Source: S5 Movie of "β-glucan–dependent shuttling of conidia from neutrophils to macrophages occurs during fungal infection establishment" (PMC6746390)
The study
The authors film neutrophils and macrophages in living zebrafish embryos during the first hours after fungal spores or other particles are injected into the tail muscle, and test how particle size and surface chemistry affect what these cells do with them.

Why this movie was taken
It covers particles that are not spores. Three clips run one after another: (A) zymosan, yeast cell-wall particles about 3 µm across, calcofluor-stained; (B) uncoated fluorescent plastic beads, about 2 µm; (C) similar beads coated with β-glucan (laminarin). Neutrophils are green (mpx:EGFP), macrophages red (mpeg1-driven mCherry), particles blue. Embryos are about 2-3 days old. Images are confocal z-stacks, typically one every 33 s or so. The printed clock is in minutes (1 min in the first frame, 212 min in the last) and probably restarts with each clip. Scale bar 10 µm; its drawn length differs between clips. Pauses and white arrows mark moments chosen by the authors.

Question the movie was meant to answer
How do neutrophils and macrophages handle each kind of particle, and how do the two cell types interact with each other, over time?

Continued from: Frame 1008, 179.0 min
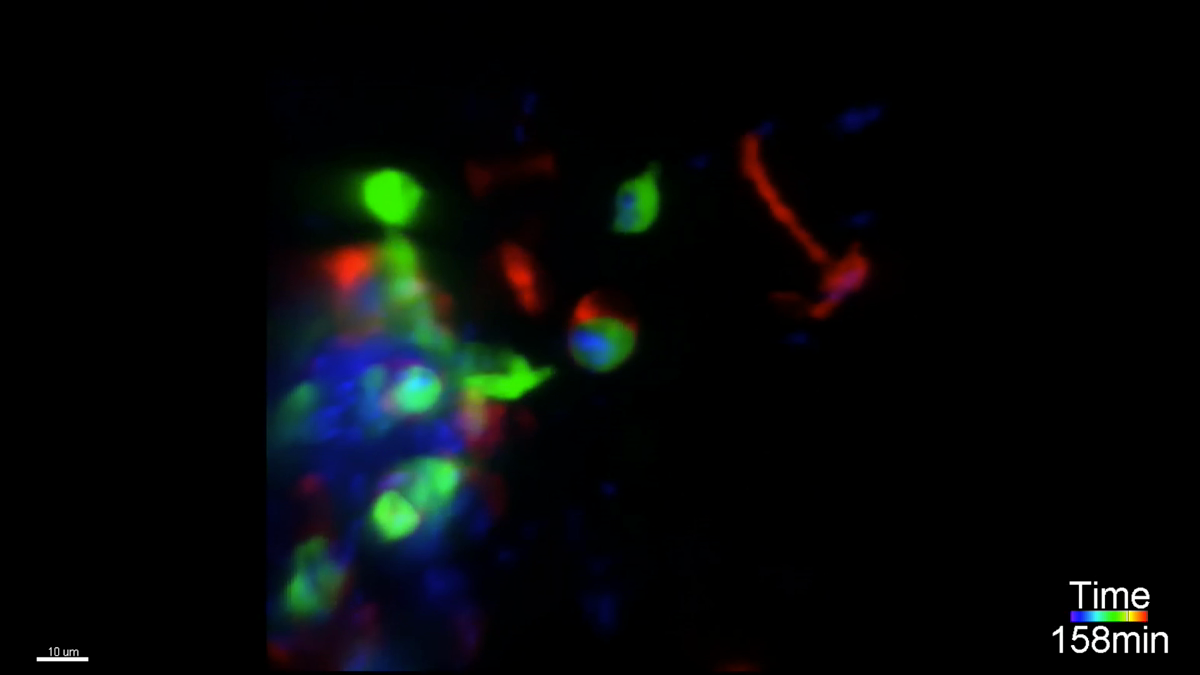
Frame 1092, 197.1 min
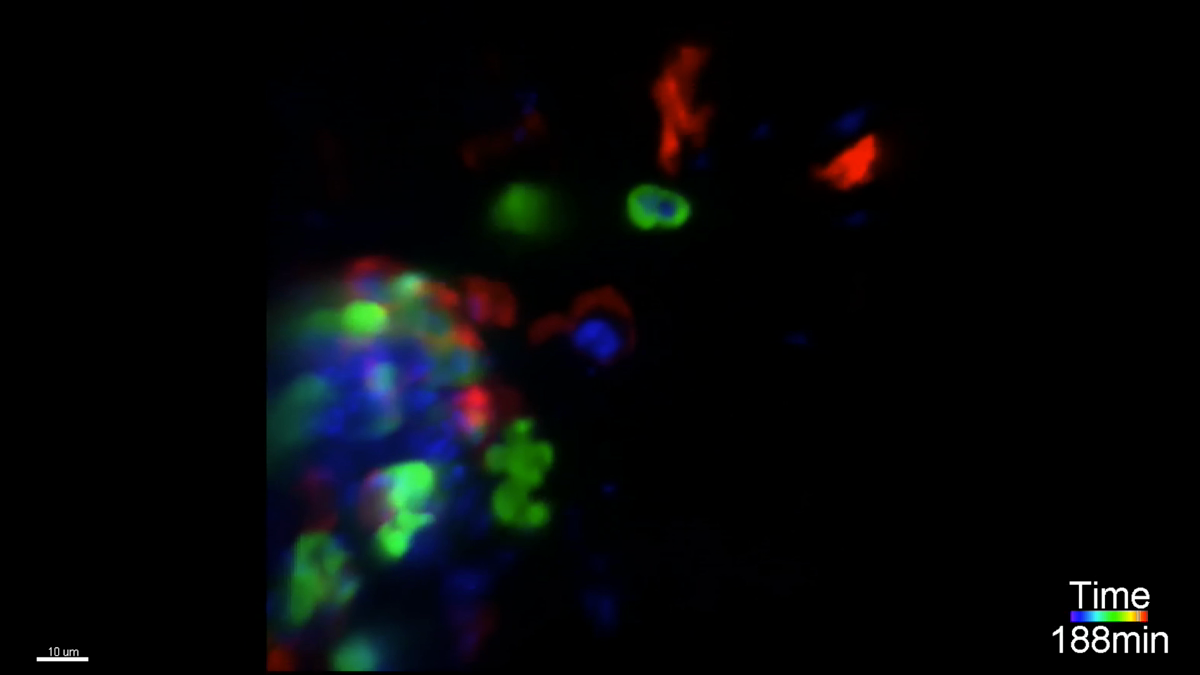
The ring-shaped macrophage has now completed the efferocytosis: its captured neutrophil loses its EGFP, while the beads stay inside. Up to 170 min on the clock the EGFP declines gently, to about half its level at capture. Then it drops by some 60% within about a minute, between 170 and 171 min, and is nearly gone by 180, leaving beads at one side of a dark, roughly 12 µm space that mCherry wraps. Bead signal stays level throughout and the upper carrier keeps its EGFP, so neither depth nor bleaching explains it. EGFP is quenched in mildly acidic phagosomes (its pKa is about 6, PMC11024195). The slow phase may therefore be gradual acidification or proteolysis, and the sudden drop rupture of the dead cell, letting acid and proteases reach its cytosol; this is an inference. Plastic cannot be digested.

In the deposit, a rounded, bead-packed neutrophil loses about 70% of its EGFP between 176 and 182 min with its bead signal unchanged, possibly the same fate, or lysis in place. The bright, bead-free neutrophil overlapping mCherry at 173 min probably moves on and becomes many-lobed, either ruffling or blebbing.

The upper carrier keeps bright EGFP around its beads, showing that a load alone does not cause this loss. A macrophage now lies within a few micrometres of it.

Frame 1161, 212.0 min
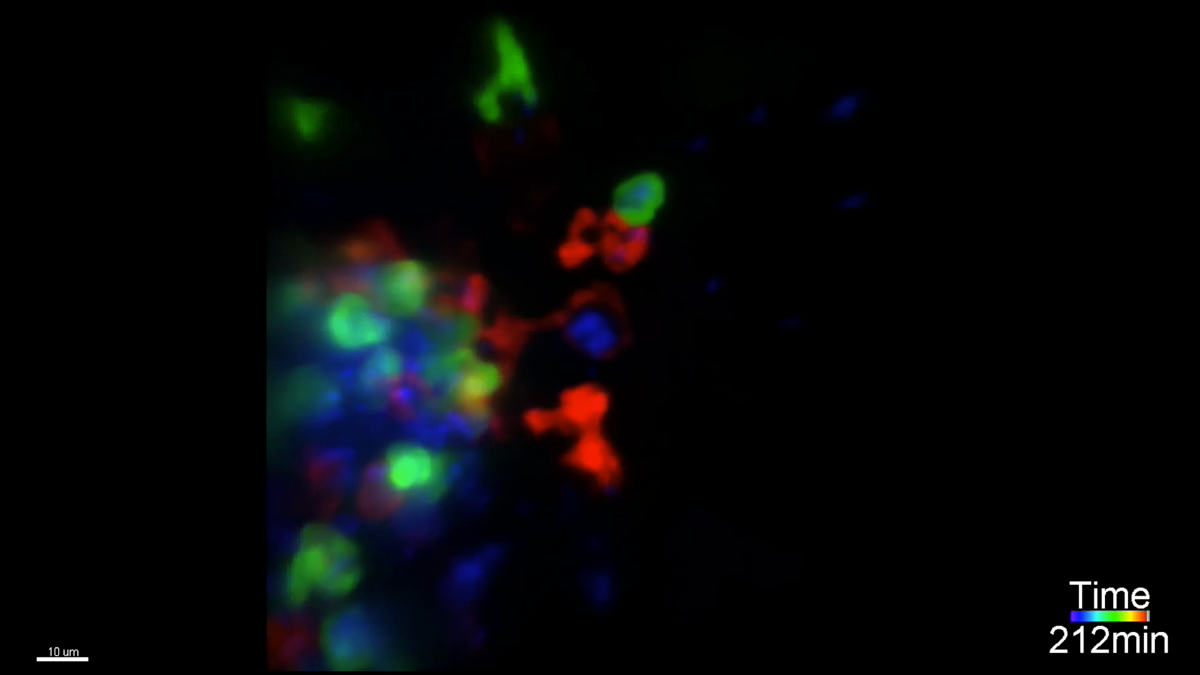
The digested neutrophil's beads stay inside the ring-shaped macrophage to 212 min on the clock, with no EGFP returning, which supports completed efferocytosis and lasting storage of indigestible plastic. A bright neutrophil touches this macrophage at 199 min and is gone by 204, so it merely passed.

The upper carrier meets a similar test but is not eaten. A macrophage touches it by 191 min, spreads across one side by 195, then shifts below it and stays in contact. The carrier changes orientation but keeps its EGFP and bead signal. Probably it shows no strong "eat-me" signal, so contact and cargo alone do not trigger engulfment. Bead signal in the macrophage is already present at first contact, making a shuttle unproven.

A second macrophage crawls past the carrier and the ring-shaped cell, about 70 µm in 24 min, without taking either's cargo. At the deposit, neutrophil EGFP overlaps mCherry from 204 min, which could be early engulfment or stacked cells. The many-lobed neutrophil leaves by 191 min, favouring ruffling over death.

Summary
Neutrophils and macrophages share particle clearance by crawling, engulfing and exchanging material through direct contact. With zymosan, a neutrophil carries particles in its rear. At 40 min on the clock they bulge past its EGFP, at 41 min they touch a thin macrophage process, and by 42 min they lie inside it without obvious EGFP, while the neutrophil moves on.

In the uncoated-bead clip, the clock restarts. A macrophage divides early (1–15 min), and neutrophils load beads and gather at the deposit from about 34 to 81 min, perhaps drawn by LTB4-like relay or by the deposit itself. A bead-packed neutrophil, round since about 77 min, is drawn off the deposit between 112 and 120 min and wrapped by a macrophage. Its EGFP is steady to about 145 min, halves by 170, then collapses within about a minute. Its beads remain inside the macrophage at 212 min, as expected for plastic that cannot be digested. Another loaded neutrophil, still changing shape, is touched repeatedly but never eaten.

In the β-glucan-bead clip (clock 1–16 min), a neutrophil crawls up to a macrophage with a string of beads. At 7 min the last bead at its trailing end meets a macrophage process. By 8 min that single bead lies within the macrophage and travels with it, about 28 µm by 16 min. The neutrophil leaves intact with the rest.

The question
The movie shows two routes. Zymosan (clip A, 40–42 min) and a β-glucan-coated bead (clip C, 7–8 min) pass from a living neutrophil to a macrophage: a shuttle. Uncoated beads are taken up by neutrophils and, apparently, directly by some macrophages. One macrophage engulfs a whole bead-laden neutrophil, which is efferocytosis (clip B, contact by 111, enclosed by about 122, EGFP collapse at 170–171 min), and I saw no shuttle of bare beads. Plastic is therefore transferable once it wears β-glucan, which supports surface chemistry as a trigger. The clips cannot prove it: each route rests on one or two chosen examples, and the clips differ in length, bead load and crowding. A second neutrophil in the deposit also loses its EGFP at 176–182 min, but its engulfment is not clear.

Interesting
1. Both shuttles hand over cargo from the neutrophil's rear to a thin macrophage process. The rear may be where cargo is exposed or expelled. The position is seen twice; its cause is a guess. In clip C the bead carries little EGFP beforehand, so it may have been held at the surface. Membrane-targeted labels would show whether cytoplasm or membrane still covers it.

2. The engulfed neutrophil keeps full EGFP for over 20 min after enclosure, fades slowly, then collapses in about a minute while its beads stay bright. It may have been swallowed intact, perhaps even alive; slow acidification followed by rupture would fit. I am confident of the two phases, less of their cause. A pH-stable neutrophil label, a phosphatidylserine reporter and a V-ATPase inhibitor would separate these.

3. A macrophage divides near the particles, and its daughters crawl within minutes. Division is very likely; a link to particles is a guess. A histone reporter and mitotic counts in bead-injected versus mock-injected embryos would test it.

4. A daughter macrophage holds a roughly 10 µm unlabelled space from 23 min. Neutrophils crossing over it make it look filled for a moment, yet it empties each time. It shrinks away as the cell wraps the neutrophil (about 120–127 min), and another macrophage near the deposit holds a similar space. It could be a giant macropinosome supplying membrane, or a phagosome around unlabelled debris. Membrane and PI3P reporters plus fluorescent dextran would help.

